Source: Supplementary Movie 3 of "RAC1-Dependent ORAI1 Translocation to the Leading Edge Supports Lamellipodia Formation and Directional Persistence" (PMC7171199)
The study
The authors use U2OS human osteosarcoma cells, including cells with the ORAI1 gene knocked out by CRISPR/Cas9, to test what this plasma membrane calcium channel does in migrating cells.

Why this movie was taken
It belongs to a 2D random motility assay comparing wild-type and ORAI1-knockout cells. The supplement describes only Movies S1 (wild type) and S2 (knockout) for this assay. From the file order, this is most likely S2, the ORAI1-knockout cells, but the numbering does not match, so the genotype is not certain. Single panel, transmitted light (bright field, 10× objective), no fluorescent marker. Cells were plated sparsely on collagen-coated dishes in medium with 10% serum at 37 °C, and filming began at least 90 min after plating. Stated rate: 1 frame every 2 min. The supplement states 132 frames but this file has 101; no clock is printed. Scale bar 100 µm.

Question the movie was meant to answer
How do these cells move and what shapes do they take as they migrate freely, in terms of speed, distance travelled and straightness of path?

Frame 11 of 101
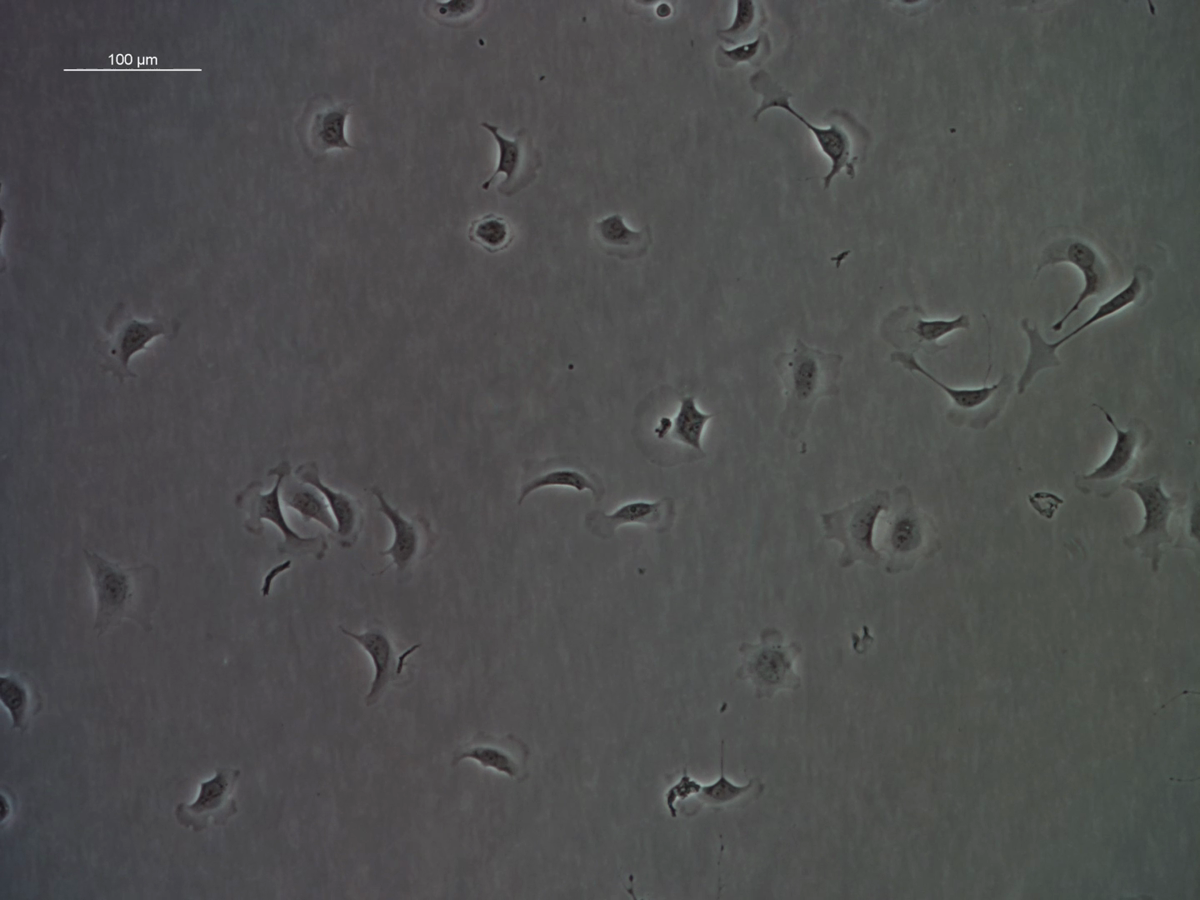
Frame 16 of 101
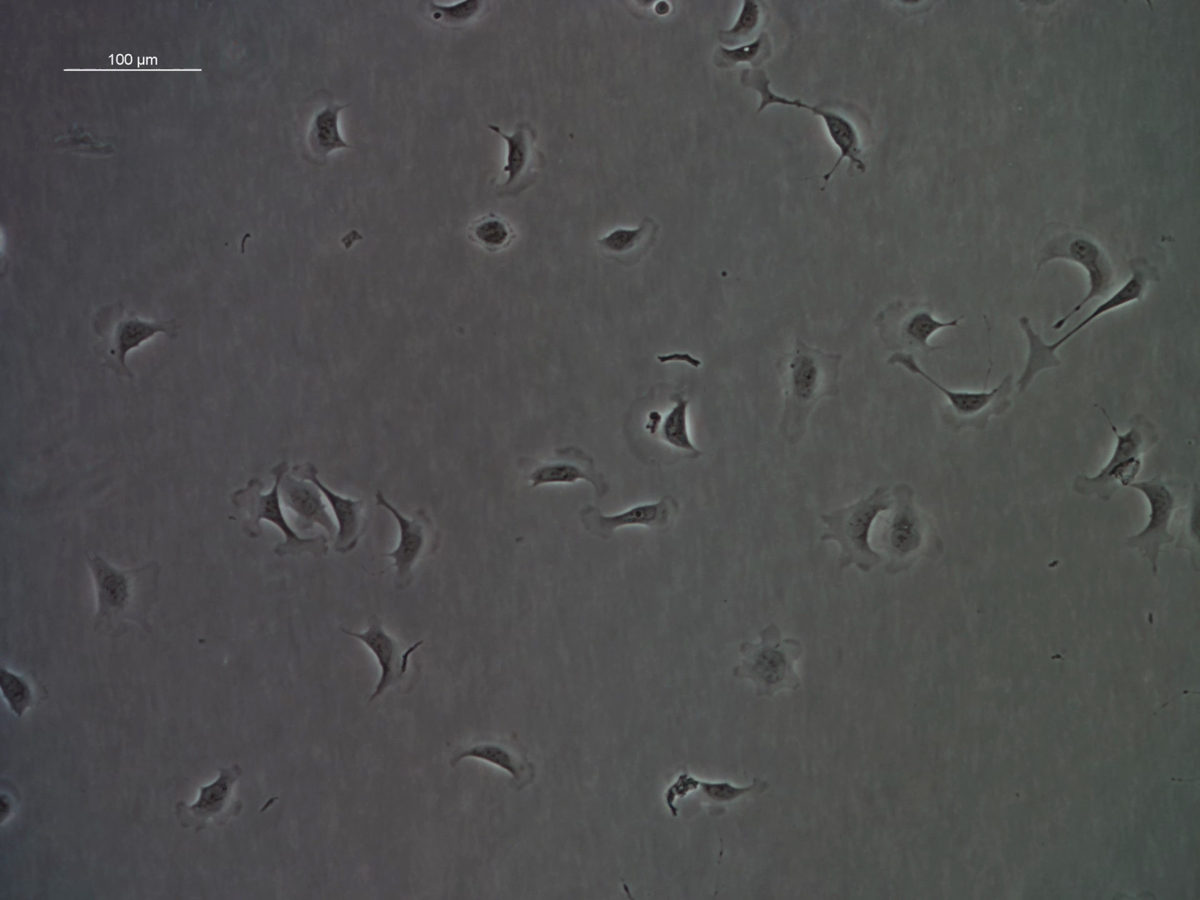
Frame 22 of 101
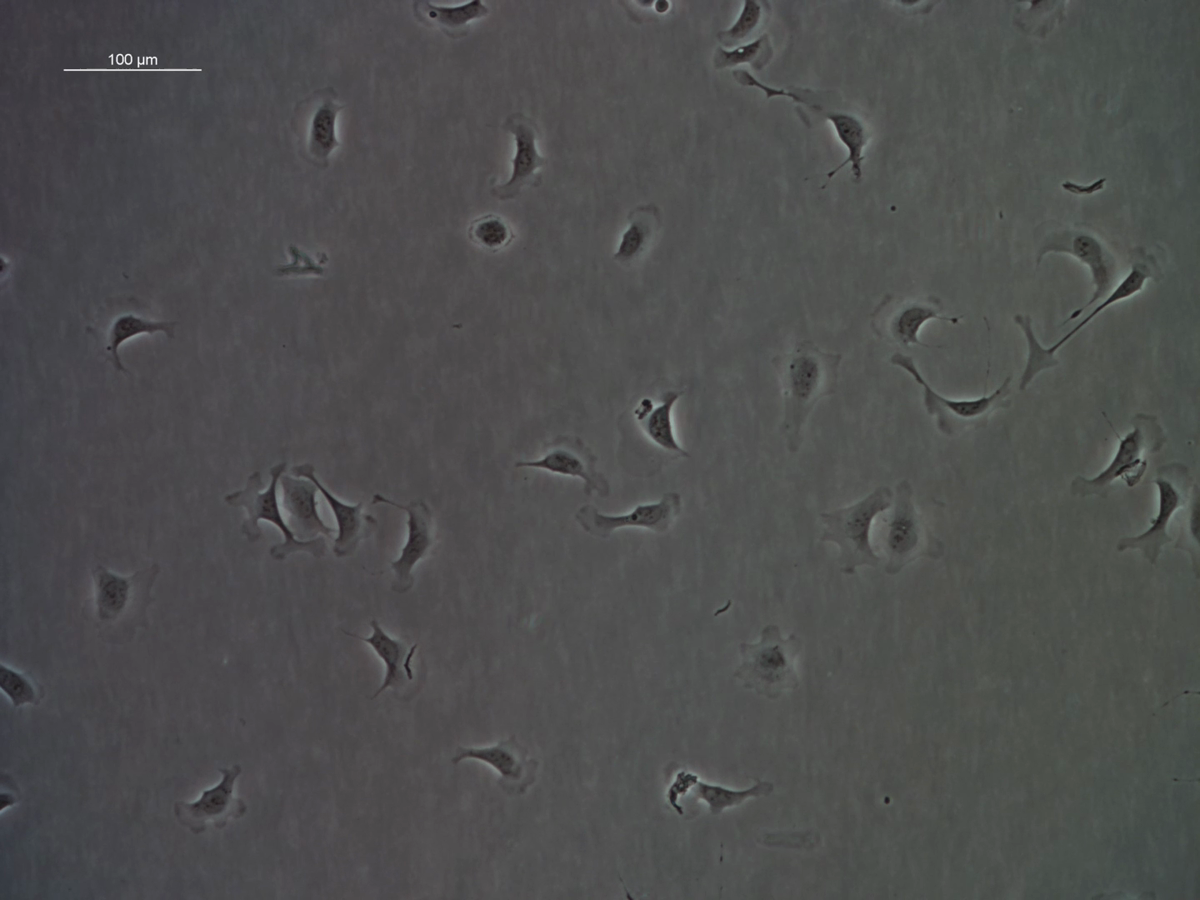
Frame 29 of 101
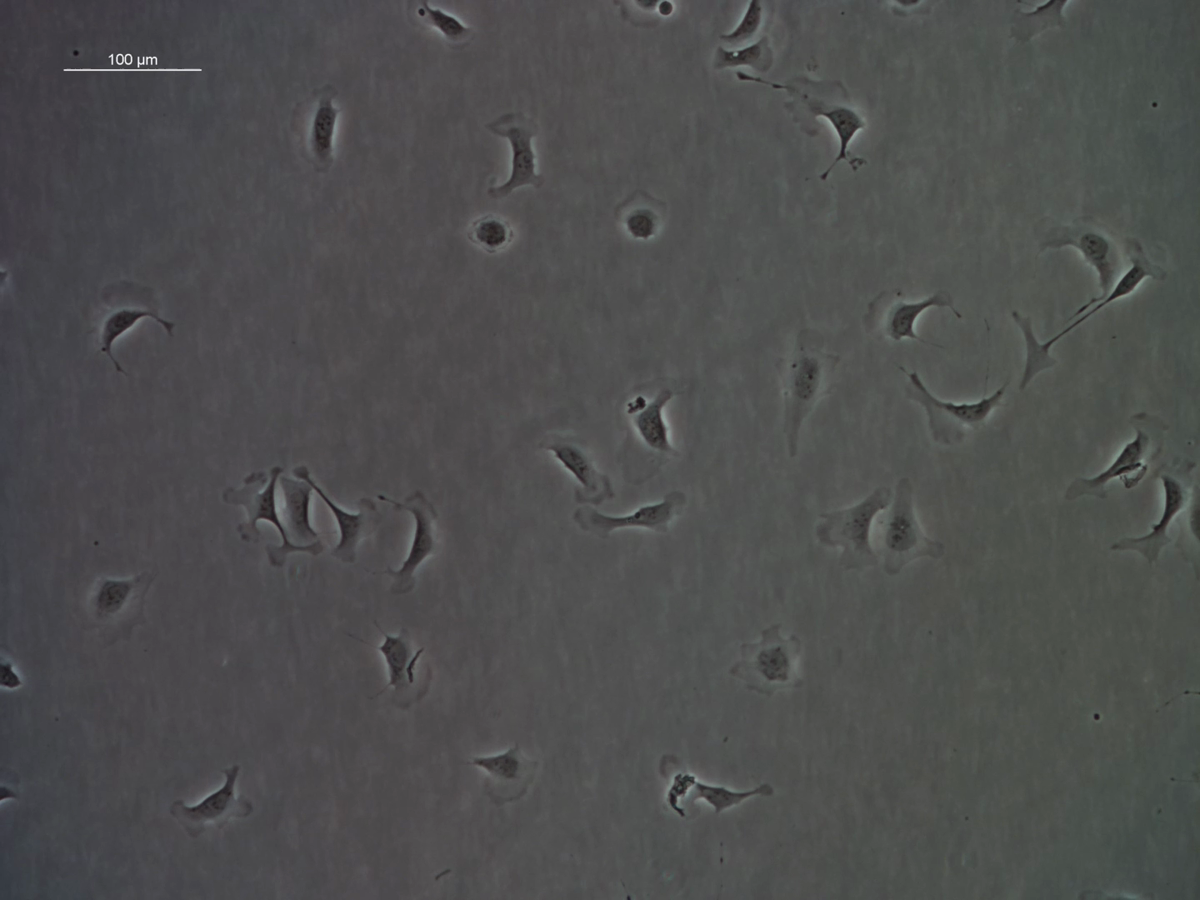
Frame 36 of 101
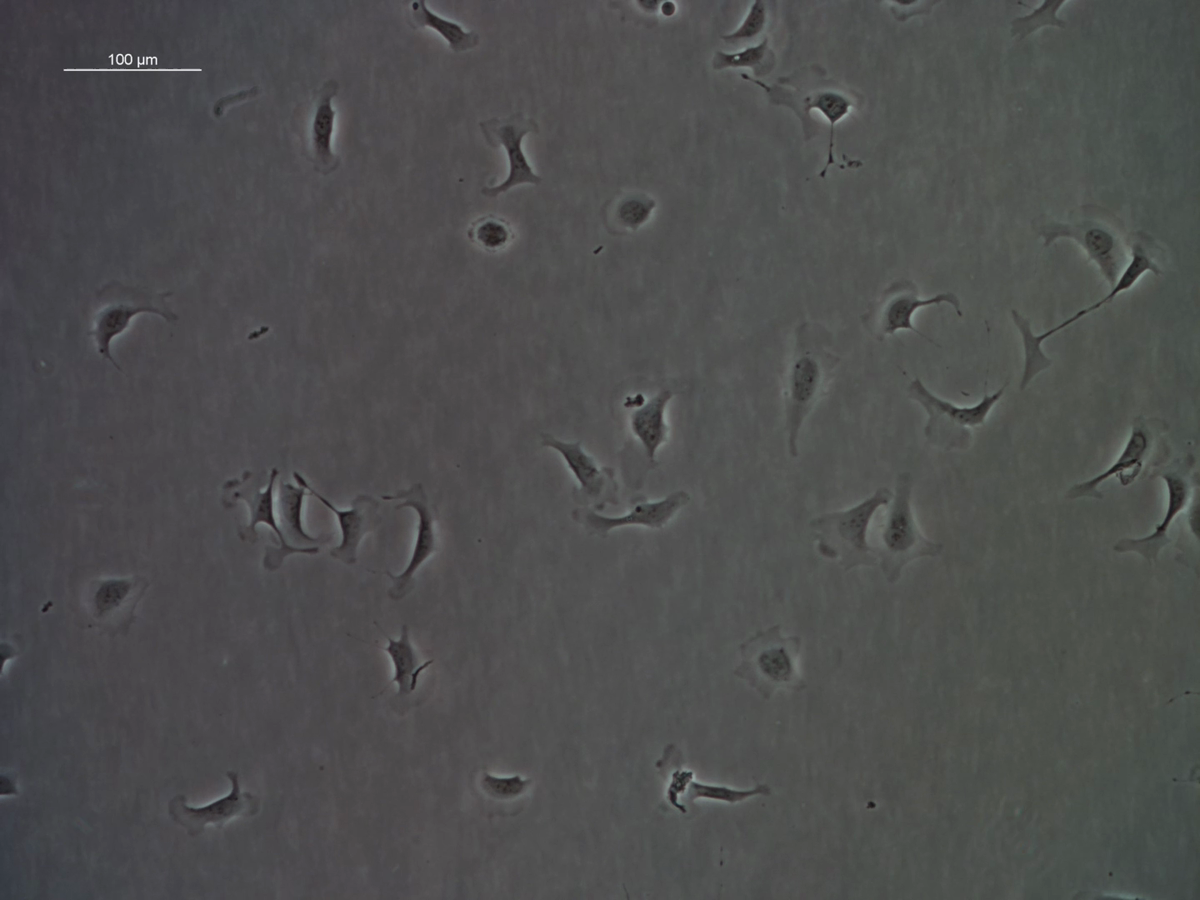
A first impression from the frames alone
Rear release seems to occur in two modes: sudden collapse and slow sliding. Seen: some tails hold and thin, then lose most of their length in a few frames (three-armed cell, frames 7-9; cell left of the central crescent, frames 41-43). Others shorten gradually over ten minutes or more (top cell's stalk, about frames 50-60; lower-right spindle, about frames 88-93). Established: retraction can follow either rupture of loaded adhesions or regulated adhesion disassembly. Inference: the balance between modes may be a more sensitive readout of calcium-dependent turnover than mean speed, and could explain uneven speed within one field.

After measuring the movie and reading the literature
Cell tails let go at widely varying speeds
When these bone cancer cells crawl, some trailing tails vanish within two minutes and others are pulled in over ten minutes or more, but one tail can do both, the same range is seen in the wild-type companion movie, and two separate modes were not shown.

Crawling cells must free their rear. The first reader saw two styles, collapse and slide, and proposed that their balance reads out calcium-dependent adhesion turnover.

The tests that would establish mechanism cannot be run here: no adhesion, force or calcium signal was imaged, and frames are two minutes apart. The automated count is also weak. Of 19 main-movie events it kept, only 9 are clear tail releases by eye.

What is seen is a wide range of speeds. Of the six named cells, two release fast, two slowly, one in steps, and one is not a release. The tail left of the central crescent is present at frame 42 and gone at 43; the three-armed cell loses its arm over frames 6-9. The top stalk takes frames 51-58 to withdraw 30 µm, and the spindle shortens over ten frames. The upper-right foot retreats stepwise. At bottom centre the body leaves an attached beaded fibre.

Two modes are not demonstrated. One main-movie tail slides and then disappears, and one in Movie 1 slides and then collapses. In Movie 1, with 124 events not individually reviewed, neither peak speed nor duration was significantly multimodal. Simulation shows that well-separated equal modes would usually have been detected there, whereas overlapping ones would not, and that the main movie's 19 events are too few.

Some measurements point the other way. Main-movie peak speeds prefer two components by BIC, and the nine approved events leave a gap between 4.7 and 8.1 µm/min. Mask breaks probably widen that gap, and kymographs place two other releases near 7 µm/min, but nine events cannot settle it. Tail length explained some variation in the main movie and little in Movie 1.

No ORAI1 effect was detected: p = 0.25 for peak speed and 0.40 for duration, from one field each. The S4 wild-type still resembles Movie 1; the main genotype rests on file order.

My reading, partly inferred, is ordinary tail release in which sliding, stepping and snapping can follow one another. The source paper's text, Figs 1 and 7, and Figs S3 and S4 measure tracks and leading edges, not tails. Abrupt mesenchymal tail retraction is described in PMC10881163, and Orai1-dependent adhesion disassembly at the rear in PMC7159923. The finding is visible but familiar, and its proposed meaning is untested.

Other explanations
1. Two true mechanisms, rupture and regulated disassembly. For: one-interval losses against slides of about 2 µm/min; BIC and the 4.7-8.1 gap in the main movie. Against: two releases near 7 µm/min by kymograph, mixed releases in single tails, no significant multimodality in S1 despite good power for clear separation. Unequal or overlapping modes remain possible, and no mechanism was imaged. About 15%.
2. Speed set by tail length and width. Peak against length: main rho = 0.54, p = 0.016; S1 rho = 0.11, p = 0.24. Peak against width: -0.39 (p = 0.10) and -0.19 (p = 0.03). Partial at most, and measured on the unreviewed sets. About 7% as a full account.
3. Artefact (mask breaks, sideways swing, debris). True of 7 of 19 kept main events, so much of the automated fast class is suspect. Not true of the (42-43) and (66-67) losses, which are plain in raw frames. About 8% as a full account of the apparent classes.
4. ORAI1 loss shifts the balance. Not detected, not excluded. It concerns genotype, not the mode question, so it is outside the percentages.

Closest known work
Nearest opened: PMC10881163. It states that fibroblasts show irregular, abrupt retraction of a narrow trailing edge, often apparently passive after adhesion release, against steady acto-myosin-driven rear retraction in keratinocytes. Same: abrupt and steady retraction are recognised. Left as new here: only that a broad range is seen within one U2OS field, without a demonstrated class boundary.

PMC7159923 (opened): STIM1/Orai1 calcium influx near trailing-edge adhesions drives adhesion disassembly through ORP3/IQSec1 in MDA-MB-231 cells. Same: calcium linked to rear release. Differs: adhesion imaging, no release-speed classes in the passages read.

PMC7171199 (source paper, opened): no tail measurement found.

Not opened, abstract only: PMC8745645 (STIM1 and adhesion dynamics in osteosarcoma); PMC3523968 (model of tail attachment and detachment).

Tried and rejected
- First retraction detector (37 main, 134 S1 events): kymographs showed dim lamellipodia and broken fibre masks counted as one-frame losses.
- Second detector: kept 19 of 37 main and 124 of 154 S1 candidates. Eye review then passed only 9 of the 19 as clear tail releases. It kept 4 known cases and missed the three-armed arm and the top stalk.
- Fixed straight-axis kymographs for the spindle, left-crescent and second upper-right tail: the axis missed or was swept by the tail.
- Whole-image drift for S1: implausible values, not used.
- Thinning as a sign of imminent release: the tail at (238,777) thinned but was not released by frame 82.
- First crops of the spindle and bottom-centre cell were wrong and repeated.
- Power check run after review: main movie underpowered, S1 adequate only for well-separated equal modes.

